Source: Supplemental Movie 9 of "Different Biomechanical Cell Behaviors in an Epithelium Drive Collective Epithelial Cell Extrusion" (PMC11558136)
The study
The authors mix epithelial cell lines in flat culture and ask how different levels of the polarity protein aPKCi (atypical protein kinase C iota), and different mechanical behaviour of neighbouring cells, affect how the tissue is organised.

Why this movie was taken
It follows the mixed culture at a late stage. About 10% of the cells are MDCKII (dog kidney) cells with doxycycline-inducible GFP-aPKCi; the rest are wild-type MCF-10A (human mammary) cells, grown together in MCF-10A medium. Filming is at nine days post-seeding. Single panel, phase contrast only: GFP is not shown, so no colour marks the cell type, and no label identifies individual structures. One frame every 10 min; 152 frames, so about 25 h. No clock is printed. Scale bar 100 µm.

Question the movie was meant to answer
How do the two cell populations behave and how are they arranged, relative to each other, late in co-culture?

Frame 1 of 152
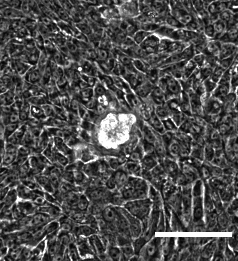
Two epithelial lines share one sheet here. MCF-10A cells, the majority, are motile mammary cells whose junctions and actomyosin let them crowd and pull on neighbours. MDCKII cells normally form cohesive, polarised islands sealed by tight junctions, where aPKCi, working with Par6 and Par3, defines the apical domain and can restrain actomyosin contractility at the cell cortex. The experiment asks whether differences in aPKCi level and in mechanics between neighbours decide if the minority stays integrated, sorts into clusters or is squeezed out.

By nine days the culture is confluent and crowded: polygonal and spindle-shaped cells with clear nuclei fill nearly all of the substrate, and some lie in aligned streams, suggesting anisotropic packing or tension. At the centre, a lobed cluster about 50 µm across rises out of the sheet; its intense phase brightness means thick, rounded cells with little spreading. Flattened cells seem to curve around its base.

The cluster is probably a compacted MDCKII group being confined or extruded by MCF-10A cells, but without GFP its identity is unproven, and a mound of MCF-10A cells or a dying aggregate would look similar. Small bright bodies nearby are probably rounded or dying cells. One frame cannot show whether the cluster is stable, contracting or leaving.

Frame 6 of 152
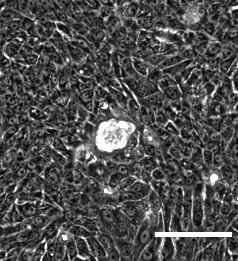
The raised cluster holds its place and rounds up only slightly over 50 minutes. The notch beside its upper lobe becomes shallower, but the lobe still projects as a shoulder at frame 6, and the overall width stays near 50 µm. This fits an aggregate in which cell–cell adhesion and cortical tension are beginning to pull protruding cells into the mass. A slight tilt or roll could also change the outline, and neither explanation tells us whether these are MDCKII or MCF-10A cells.

Other bright bodies appear near the cluster or over the sheet and are gone within one or two frames, so they are most likely shed cells or debris drifting in the medium; the earlier note's reading of nearby bodies as rounded or dying cells suits only those that persist, such as the one just above the cluster. The cluster stays put while these drift, so it is probably still anchored to the sheet.

Around it, cells shift and reshape modestly, but the sheet stays closed and the aligned streams persist, as expected when crowding limits neighbour exchange.

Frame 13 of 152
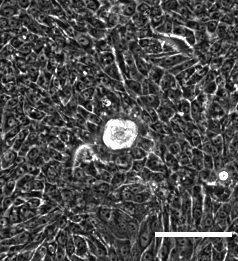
The cluster compacts. Its remaining side lobe is drawn in over roughly the first 30–50 minutes, leaving a nearly round, smooth mass whose width falls from about 52 to 45 µm; after that it changes little. Adhesion and cortical tension would produce such rounding, though tilt or loss of cells could also shrink the outline. The cluster and the small persistent bright body above it shift at least 5 µm in the same direction, so the sheet beneath is probably carrying both.

Beside the cluster's base, a curved bright rim sharpens and lengthens around a granular cell or small group, and a similar edge further away broadens. Both persist between frames, so they suggest the sheet is lifting or folding locally, perhaps by crowding or by fluid pumped beneath it, as in MDCK domes. Polygonal cells stay packed against the cluster and no gap opens, but phase contrast still cannot tell which line formed it.

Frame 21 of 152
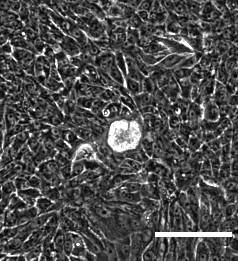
The cluster keeps its size, about 44 µm, but its surface is not settling into a smooth sphere. A narrow cleft opens in its upper edge by about frame 17 and persists, marking off a lobe. Local contraction or loosened adhesion between cells could produce it, though a slow roll could also bring an existing groove into view. The cleft does not widen, so there is no sign of the mass splitting.

The sheet beside it is probably still dividing. One cell just below the cluster rounds into a smooth ring about 21 µm across at frames 14–15, with a dark bar inside at 15 that could be a metaphase plate; it shows a bright edge at 16 and has flattened by 17. Brief rounding like this fits mitosis, although two daughters are not clearly resolved here.

The cluster moves about 6 µm away from the curved rim, which stays put, while the small persistent body moves about 13 µm toward the cluster. This weakens my earlier idea that one sheet movement carries both. More likely, cells around the base are rearranging: arcs of cells follow its upper margin. The monolayer is therefore crowded but still fluid enough to remodel, without gaps. The rim persists without spreading, fitting a local fold better than a growing dome. Cell identity remains unresolved.

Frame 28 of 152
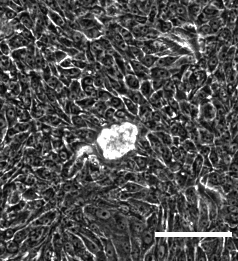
The cluster stays in place, cleft open, for about an hour, then shifts abruptly between frames 27 and 28. Within 10 minutes it moves about 11 µm toward the curved rim, its outline grows from about 44 to 53 µm, and a lobed contour replaces the notched one. Growth or division cannot be that fast, and the neighbouring cells do not jump with it. Most likely the mass tipped or rolled on a narrow or loosening attachment, exposing a broader face; sudden relaxation of cortical tension is less likely but possible. My earlier reading of compaction is therefore weaker, since tilt alone could have narrowed the outline.

The curved rim loses its smooth arch as granular, rounded material appears beneath it, probably stressed or extruding cells rather than an inflating dome. Two more distant folds also broaden, consistent with crowding buckling the sheet in several places. The monolayer stays closed, and the cluster has not left it.

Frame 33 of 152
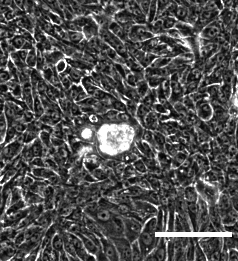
The cluster settles after its abrupt shift. It stays beside the same neighbours, and over 50 minutes its lobes merge into a smoother, shorter outline: height falls from about 48 to 41 µm, while width drops only from about 53 to 49 µm. An upper cleft is still distinct at frame 30 and largely gone by 33. Adhesion and cortical tension could be drawing the mass back together, or it may still be tilting on its attachment.

A rounded body about 14 µm across appears beside the cluster only at frame 33. It may be a cell shed from the cluster, a locally rounding cell or a drifting one; whether it stays will help decide. The ring-like body just above is the same small body that has lain there since the start: it was tucked against the cluster's edge at frames 22–28 and comes clear again at 29. It is probably a dying cell or cell remnant, only loosely attached. Farther off, an angular outline rounds into a bright-rimmed oval, consistent with cell rounding before division or extrusion.

The rim beside the cluster shortens and the larger distant fold loses its bright streaks, so these buckles appear partly reversible. The sheet remains closed.

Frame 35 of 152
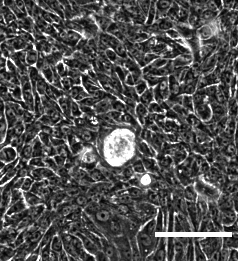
The cluster turns or rolls again between frames 33 and 34, then holds steady. Within 10 minutes its long axis swings from across to nearly upright, so its outline goes from about 50 by 42 µm to roughly 41 by 50 µm while its centre moves about 15 µm. The dimensions swap with little change in apparent size, which favours whole-body rotation on a loose attachment over contraction. Thin, curved cells and nucleated neighbours lie along the margin it vacates, so at least that edge probably overlay a continuous sheet.

The 14-µm body does not stay: a matching one lies on the cluster's opposite side in frame 34, then about 18 µm farther away. If it is the same body, it is loose in the medium, not a locally rounding cell.

The ring-like body above again looks like a clump of granules. It has switched between ring and clump since the start, so it is more likely a loose remnant turning over than a cell now breaking up. The curved rim beside the cluster is now replaced by granular, rounded material surrounding what looks like a nucleus, so it is probably a raised or stressed cell still within the sheet.

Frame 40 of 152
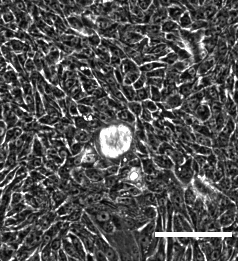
The cluster stays seated for about 40 minutes, then tips again between frames 39 and 40. Within that step its height falls from about 52 to 44 µm while its width stays near 42 µm, and its centre moves roughly 12 µm. This is the third abrupt change after a quiet spell, and again the neighbouring cells do not jump with it. A rounded mass rocking on a small or weak attachment fits better than gradual remodelling, although losing a lobe could also shorten it. Cell borders are visible where its lower margin lay, so this side too overlay a closed sheet.

The 14-µm body was loose: it has left the cluster's side by frame 37. Another bright body appears nearby at frame 38 and stays, set in a granular, star-shaped patch with cell edges converging on it. That suggests a dying cell being extruded as neighbours close in, but settled debris could look similar.

The fold farther off now has bright streaks radiating from its groove, suggesting the buckled sheet is pulling on adjacent cells.

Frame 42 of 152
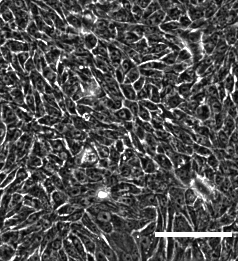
The cluster leaves the sheet. It shifts about 9 µm by frame 41, while still about 45 µm across, and is gone from the field at frame 42, so it was lost in one 10-minute step. Where it sat, nucleated polygonal cells meet border to border, with no hole. Neighbours could hardly seal so wide a gap in 10 minutes, so the monolayer was already continuous beneath it. A small bright body at its lower margin is hidden in frame 41 and visible again afterward, also showing that the cluster lay on top. It had probably been extruded earlier and kept a weak tether, which would explain the rocking; an aggregate that settled from the medium remains possible.

Its cell type is not shown here, but MDCKII is the better guess. In the same study's confocal stack at ten days, GFP-aPKCi MDCKII cells form rounded clusters several cells thick, standing above the MCF-10A level and largely free of cleaved caspase-3. That cluster still reaches down to the level of the MCF-10A nuclei, with a gap around it, whereas this one lies over a closed sheet.

The star-shaped patch I read as an extrusion site is gone by frame 41, leaving ordinary cells, so it was probably loose material. The granular patch beside the cluster's former position and the distant folds persist.

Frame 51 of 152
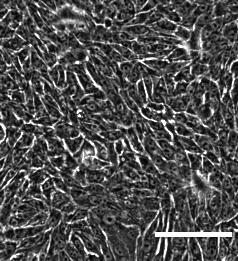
With the cluster gone, the sheet stays closed over the next 90 minutes while its cells divide, buckle and flow. Beside the upper fold, one rounded cell carries a dark bar at frame 47, likely its chromosomes at the division plane, and a straight bright cleft replaces it at 48. A second rounds just below and is cut by a bright border at 50. This is most likely mitosis and cytokinesis within the crowded layer, which adds cells and so adds to the crowding.

The fold nearest the upper edge changes most: a compact bright crease opens by frames 43–45 into a groove roughly 40–45 µm long, flanked by bright streaks, and stays open. A smaller hollow forms just below it by frames 48–51. The two small persistent bodies near the centre drift about 6–10 µm toward these folds, so the sheet beneath is probably carrying them that way. Meanwhile central cells with polygonal borders become longer and more parallel, consistent with shear or tension along the stream.

The lower fold narrows to a slit over the same period. Folds therefore deepen and relax independently, which suggests local crowding or actomyosin pulling rather than uniform pressure; fluid beneath the sheet remains possible.

The granular patch thins as curved cell borders emerge in it, so stressed material may be clearing, though no cell is seen leaving. Nothing yet separates MDCKII from MCF-10A cells.

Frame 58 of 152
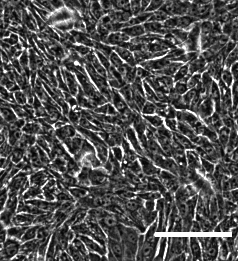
The crowded sheet keeps remodelling without opening, and strain shifts between its folds. Over these 70 minutes the upper fold stays about 40 µm long, becomes a bright-rimmed oval and moves about 10 µm. The hollow below it loses its dark centre by about frame 55 and flattens out, leaving a little pale, granular material, so it was a shallow, transient buckle. The lower slit reopens into a longer diagonal groove. Such independent changes fit locally varying crowding and actomyosin pulling.

Central cells extend the parallel stream. Of the two small bodies, one creeps about 5 µm toward the upper fold while the other barely moves, so the sheet may be shearing rather than flowing as one block.

Above the large flat cells, one cell divides. It draws in to a bright-rimmed oval at frames 56–57, with a dark bar at 57 that fits a metaphase plate, and at 58 a straight bright border splits the space into two profiles. Rounding, chromosome alignment and cleavage within about 20 minutes, while neighbours stay in contact, are what mitosis in a closed epithelium should look like. The granular patch persists under a curved rim. Cell identities remain unknown.

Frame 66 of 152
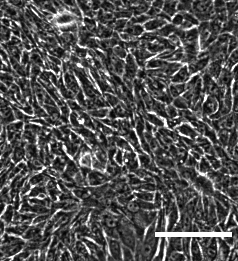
The crowded sheet is still dividing while staying closed. Two touching cells about 20 µm across are drawn in at frame 60 and stand rounded with bright rims at 61, each crossed by a dark bar that fits a metaphase plate. By frame 62 the upper one is replaced by short bright borders around small profiles, and by 63 a bright cleft cuts the lower one, leaving two bordered cells at 64–65. This order fits two neighbouring mitoses ending in cytokinesis, although chromosomes are unlabelled. In MDCK layers, actomyosin contraction and internal pressure make the room a cell needs to round up among its neighbours (PMC4696517). A third rounded cell in the central stream shows a similar dark bar at 63–64 and has flattened by 65.

The upper fold shrinks a little, from about 40 to 33 µm in length, and the one across the field narrows and dims. The lower groove keeps its radiating streaks, so tension persists there. The small central body, earlier drifting toward the upper fold, now moves about 18 µm away while its partner moves roughly 5 µm: shear has changed direction locally.

Granules gather beside that partner from frame 61, probably from a dying cell. The granular patch increasingly resolves into bordered cells, weakening my expulsion reading. Lineage remains unknown.

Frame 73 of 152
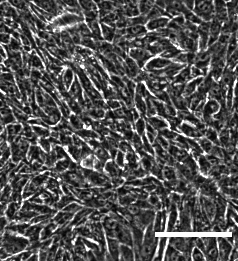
The sheet stays closed while strain is redistributed between its buckles. The upper fold, which had flattened, lengthens again from about 30 to 40 µm and tilts. Across the field, the lower groove remains distinct until about frame 69, then loses its dark trough. Bordered cells, one with a clear nucleus, now lie beside it as its radiating streaks break up. The sheet there has probably come back toward one plane as tension eased or cells rearranged, so even this persistent buckle is reversible.

The small central body moves about 11 µm in 20 minutes, then stops, while the cell it had touched stays in place. It therefore slid over the sheet, weakening my use of its drift as evidence of shear.

Near its slower partner, a tapered cell gains sharply outlined edges that converge toward the granules, suggesting local pulling, perhaps around dying material. The older granular patch shrinks as bordered cells emerge alongside. Lineage remains unresolved.

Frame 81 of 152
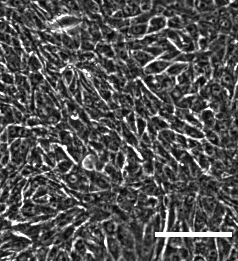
The sheet stays closed, and its cells trade crowding for alignment in one region while tightening borders in another. In the central stream, cross-running borders fade and long diagonal ones replace them, consistent with cells elongating along a shear or tension axis. To the right of the stream, junctions straighten and sharpen around cells that are now clearly bordered, suggesting higher junctional tension or relief of overlap. The fan of narrow cells converging on the granules persists, and the tapered cell within it narrows, so local pulling probably continues.

The older granular patch ends as one smooth, bright-rimmed body about 17 µm across. Its faceted outline lasts until about frame 77 and rounds by frame 80, which fits a cell losing attachments before extrusion, though a fluid-filled blister is possible. This partly revives my expulsion idea.

The small central body moves about 16 µm back toward the upper fold within 30 minutes, then nearly stops, again behaving like a loosely held passenger. The upper fold stays about 40 µm long. Lineage is still unresolved.

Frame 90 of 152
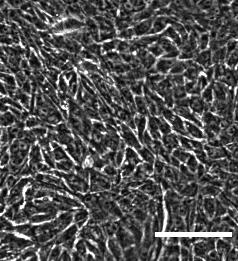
The sheet stays closed while the suspected dying cell at its former granular patch deteriorates in place. Its smooth body shrinks from about 17 to 14 µm and becomes dense and granular by frame 89, favouring a dying, extruding cell over a fluid blister. A straight border now runs into its base, as if two neighbours meet there, but it has not detached.

At the fan of narrow cells, bright granules appear farther along the stream at frames 84–85 and are gone by 87, where a smooth, elongated cell outline becomes clear. The material probably slid or dispersed over living cells. The fan persists without it, so tension within the stream may matter more than pulling around dying material.

Right of the stream, the sharp borders in my last note fade while those above link into a nearly straight line about 90 µm long, perhaps actomyosin tension shared across cells. The upper fold persists. Lineage remains unknown.

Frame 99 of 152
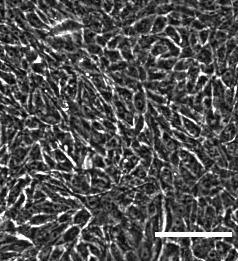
One cell in the crowded sheet divides. Beside the stream, below the upper fold, an angular outline at frame 93 becomes a bright-rimmed sphere about 20 µm across at frame 95, crossed by a dark band that fits a metaphase plate. At frame 96 a bright oblique cleft separates two dark profiles, still distinct at 97, and by 99 two cells lie on either side of a bright wedge. Plate, cleft and paired profiles within about 10–20 minutes fit division, not extrusion, and neighbours keep contact throughout.

The suspected dying cell has not left. It turns from granular to smoother and tapered, now roughly 12 by 20 µm, as if squeezed between neighbours; my reading of steady deterioration was too strong, and a living cell or small fold is possible.

The fan loses its sharp inner edges and granules appear within it. Right of the stream, the 90-µm line breaks into polygonal borders, so any shared tension there was temporary. The sheet stays closed, and lineage remains unknown.

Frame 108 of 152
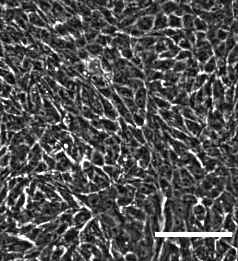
The sheet releases the strain held in its upper fold. The long groove survives intact to frame 104 and is broken up in the next step, beside an out-of-focus haze; a small rounded cell stands at its end at 105–106, and by 108 ordinary bordered cells occupy its place. Such quick loss after hours of persistence suggests a buckle snapping flat or shedding trapped material, though no object is seen leaving; no gap opens.

Below it, beside the paired small bodies, a pale granular patch emerges from frame 101 and reaches about 35 µm by 108. Cells there may be lifting, overlapping or dying; debris caught on top is possible. Another granular body slides about 18 µm along the stream while those paired bodies barely move, so it is probably loose.

The suspected dying cell rounds again and shrinks to a bright-rimmed ring about 13 µm across beside a clearly bordered neighbour. This favours slow extrusion over a fold, but it is still in place. The wedge left between the two new cells flattens away, fitting re-spreading after division. A bright-tipped oval appears in the opposite region by frame 107, and at 108 a dark bar crosses it, so it is probably entering mitosis. Lineage remains unknown.

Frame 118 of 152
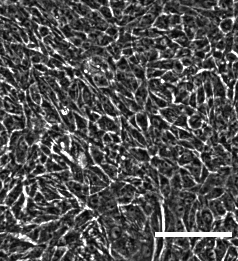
Cells divide at several places in the closed sheet. The bright-tipped oval has two parallel dark bands at frame 109, which fits separating chromosomes, a straight bright border at 110 and two bordered cells by 111–112: the clearest division so far, and not an extrusion. Where the upper fold used to lie, a rounded outline about 20 µm across holds a dark bar at 110, is cut by a compact bright bar at 111 and flattens soon after, so this too is probably cytokinesis rather than the fold returning. Right of the stream, another rounded cell with a dark bar at 117 is split by 118, and a newly rounded cell about 19 µm across shows its own bar at 118.

The granular patch beside the paired bodies resolves into bordered cells by frame 113, then shows a rounded margin around granular material. Overlapping or lifted living cells now look likelier than dead debris alone. The loose granular body glides another 12 µm while the pair barely moves.

The suspected dying cell loses its bright ring and becomes a pale, granular oval, still in place, so extrusion remains unconfirmed. Lineage remains unknown.

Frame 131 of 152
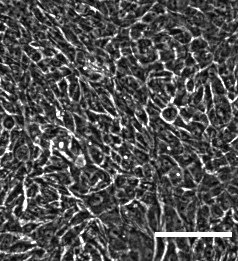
The sheet keeps adding cells despite crowding. Right of the stream, the cell rounded at frame 118 is cut by a bright cleft at 119 and leaves two bordered cells by 120–122. Two others follow: one shows a dark bar at 120 and a cleft at 121, the other a bar at 121 and a cleft at 122, and each leaves a pair of bordered cells by 123–124. At frame 129, two more oval cells each carry a dark bar that fits a metaphase plate, and both are partitioned by bright borders at 130. Another cell is rounded at 131, about 22 µm across, among neighbours that stay attached. Division should add crowding, while border rearrangement may relieve it: long cells here give way to a more polygonal mesh.

The rounded margin beside the paired bodies collapses into narrow streaks along the stream, so that raised patch is again flattening or being drawn along the stream's axis.

The suspected dying cell becomes squat and faceted but stays in place. Persisting more than eight hours since it rounded, it looks less like ordinary extrusion; a stalled extrusion or trapped remnant is likelier. Lineage remains unknown.

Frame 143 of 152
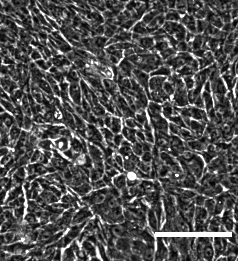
Cells in this nine-day sheet are still dividing. Right of the stream, the cell that was round at frame 131 is split by a bright straight cleft at frame 133 and replaced by flattened, bordered cells by 135. Just below, another cell is round at 139 with a dark bar at 140, a similar bright cleft appears there at 141, and angular cells occupy the spot at 143. This order fits mitotic rounding, cytokinesis within the sheet and daughters re-spreading, although chromosomes are unlabelled. Two more round cells, each crossed by a dark bar, touch across a bright gap at 133 and are flat by 135, so two neighbours were probably in mitosis together.

Nearby, smaller polygonal cells stay packed beside a nearly straight border about 70 µm long, visible from 137, probably a junction line under tension. A rimmed oval emerges from the streaked granular patch after 139, possibly a cell rounding or lifting. The suspected dying cell pales but remains. The bright body seen only at 143 may be drifting or newly shed. Lineage remains unknown.

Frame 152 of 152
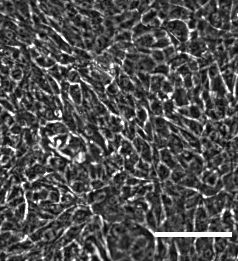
The sheet ends the movie as it has been since the cluster left: closed, crowded and still dividing. In the stream beside the streaked granular patch, one cell draws in by frame 147 and is a smooth sphere about 19 µm across by 148. A dark bar inside it, still visible at 152 as its rim fades, fits a metaphase plate or new division plane, but no daughters have separated. A second round cell by the patch at 149 has become angular by 151. At the far edge of the stream, another cell rounds at 147 with a dark bar, and at 149 a bright border separates two profiles, so it has probably just divided.

The patch loses its rimmed oval and turns diffusely granular. The bright body of frame 143 was drifting, since it is gone by 145. The suspected dying cell never leaves, so its extrusion remains unproven.

Large flat cells with faint internal borders now share a smoothly curved outer edge. They are a weak candidate for an MDCKII island: in the study's one-day and four-day movies, islands of finely textured cells are enclosed by a nearly complete bright rim with MCF-10A cells wrapped around them, which this patch lacks. It is also partly outside the field, and without GFP the movie cannot establish how the two lines are arranged.

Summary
The sheet behaves as a crowded, closed epithelium that goes on dividing. Cell–cell junctions hold it continuous while actomyosin pulling, crowding and new cells probably drive its remodelling.

At the start, a multicellular cluster about 50 µm across sat on the sheet. It rounded partly, then tipped abruptly at about 4.5, 5.5 and 6.5 h, and was lost between 6 h 40 and 6 h 50. Bordered cells already lay beneath it, so its loss left no hole. It was probably weakly tethered.

The sheet buckled and flattened in several places. The upper fold opened at about 7 h and broke up within one 10-minute step at about 17.2 h, while the lower groove flattened by about 12 h. Cells in the central stream elongated along a shared axis, and those beside it later formed a more polygonal mesh.

Probable mitoses recur from about 2 h to the end, and they are clearest after the cluster left. In more than ten cells, rounding with a dark bar was followed 10–20 minutes later by a straight bright cleft, and often by two bordered cells, for example at frames 57–59, 95–97, 108–112, 120–124 and 140–143. Neighbours stayed in contact throughout.

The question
The movie answers this only partly. It shows how the mixed sheet behaves late in co-culture: it stays closed, flows, buckles and divides, and it loses a raised cluster (frames 1–42). It does not show which cells are MDCKII or MCF-10A, because GFP is absent.

The study's other movies help to weigh the two candidates for the minority line. At one and four days, MDCKII cells form islands enclosed by a nearly complete bright rim, with MCF-10A cells wrapped around them; by the end of the four-day movie the island has shrunk and its margin is pulling in. At ten days, a confocal stack shows GFP-aPKCi MDCKII cells as a rounded cluster several cells thick. The lost cluster fits the end of that series. The patch of large, flat cells, seen in frames 1, 33, 58 and 152, has no such rim and is a weaker candidate. The likeliest reading is that the minority segregates, rounds up into a mound and can finally detach, leaving a sheet that may be all MCF-10A. The last steps are inference from separate cultures, and the movie assigns no role to aPKCi.

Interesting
1. The cluster's quiet spells and sudden tips before loss. An extruded aggregate may be held by a few adhesions that fail stepwise, or a settled aggregate may be rocked by the medium. I am fairly sure it lay on top, but unsure how it got there. In the ten-day stack the MDCKII cluster still reaches the level of the MCF-10A nuclei, with a gap around it, so closure of the sheet beneath would be a later step. GFP, E-cadherin and viability imaging in z-stacks, with controlled flow, would test this.

2. Folds that form and flatten independently, in a sheet that keeps dividing. Local compression may be stored as buckling and released by cell rearrangement, while each division adds crowding. I am confident the folds are reversible, but not of the cause. Confocal sections would separate folds from fluid-filled domes; traction microscopy, blebbistatin and ouabain would test contractility against fluid pumping, and mitomycin C would test the part played by division.

3. A rounded body lodged among cells for about 12 h (frames 80–152). It could be a stalled extrusion, a trapped remnant or a living overlapped cell. Its persistence is clear, its identity is not. Caspase-3 and membrane-integrity reporters, with lineage labels and myosin imaging in its neighbours, would decide whether it is dying and why it stays.

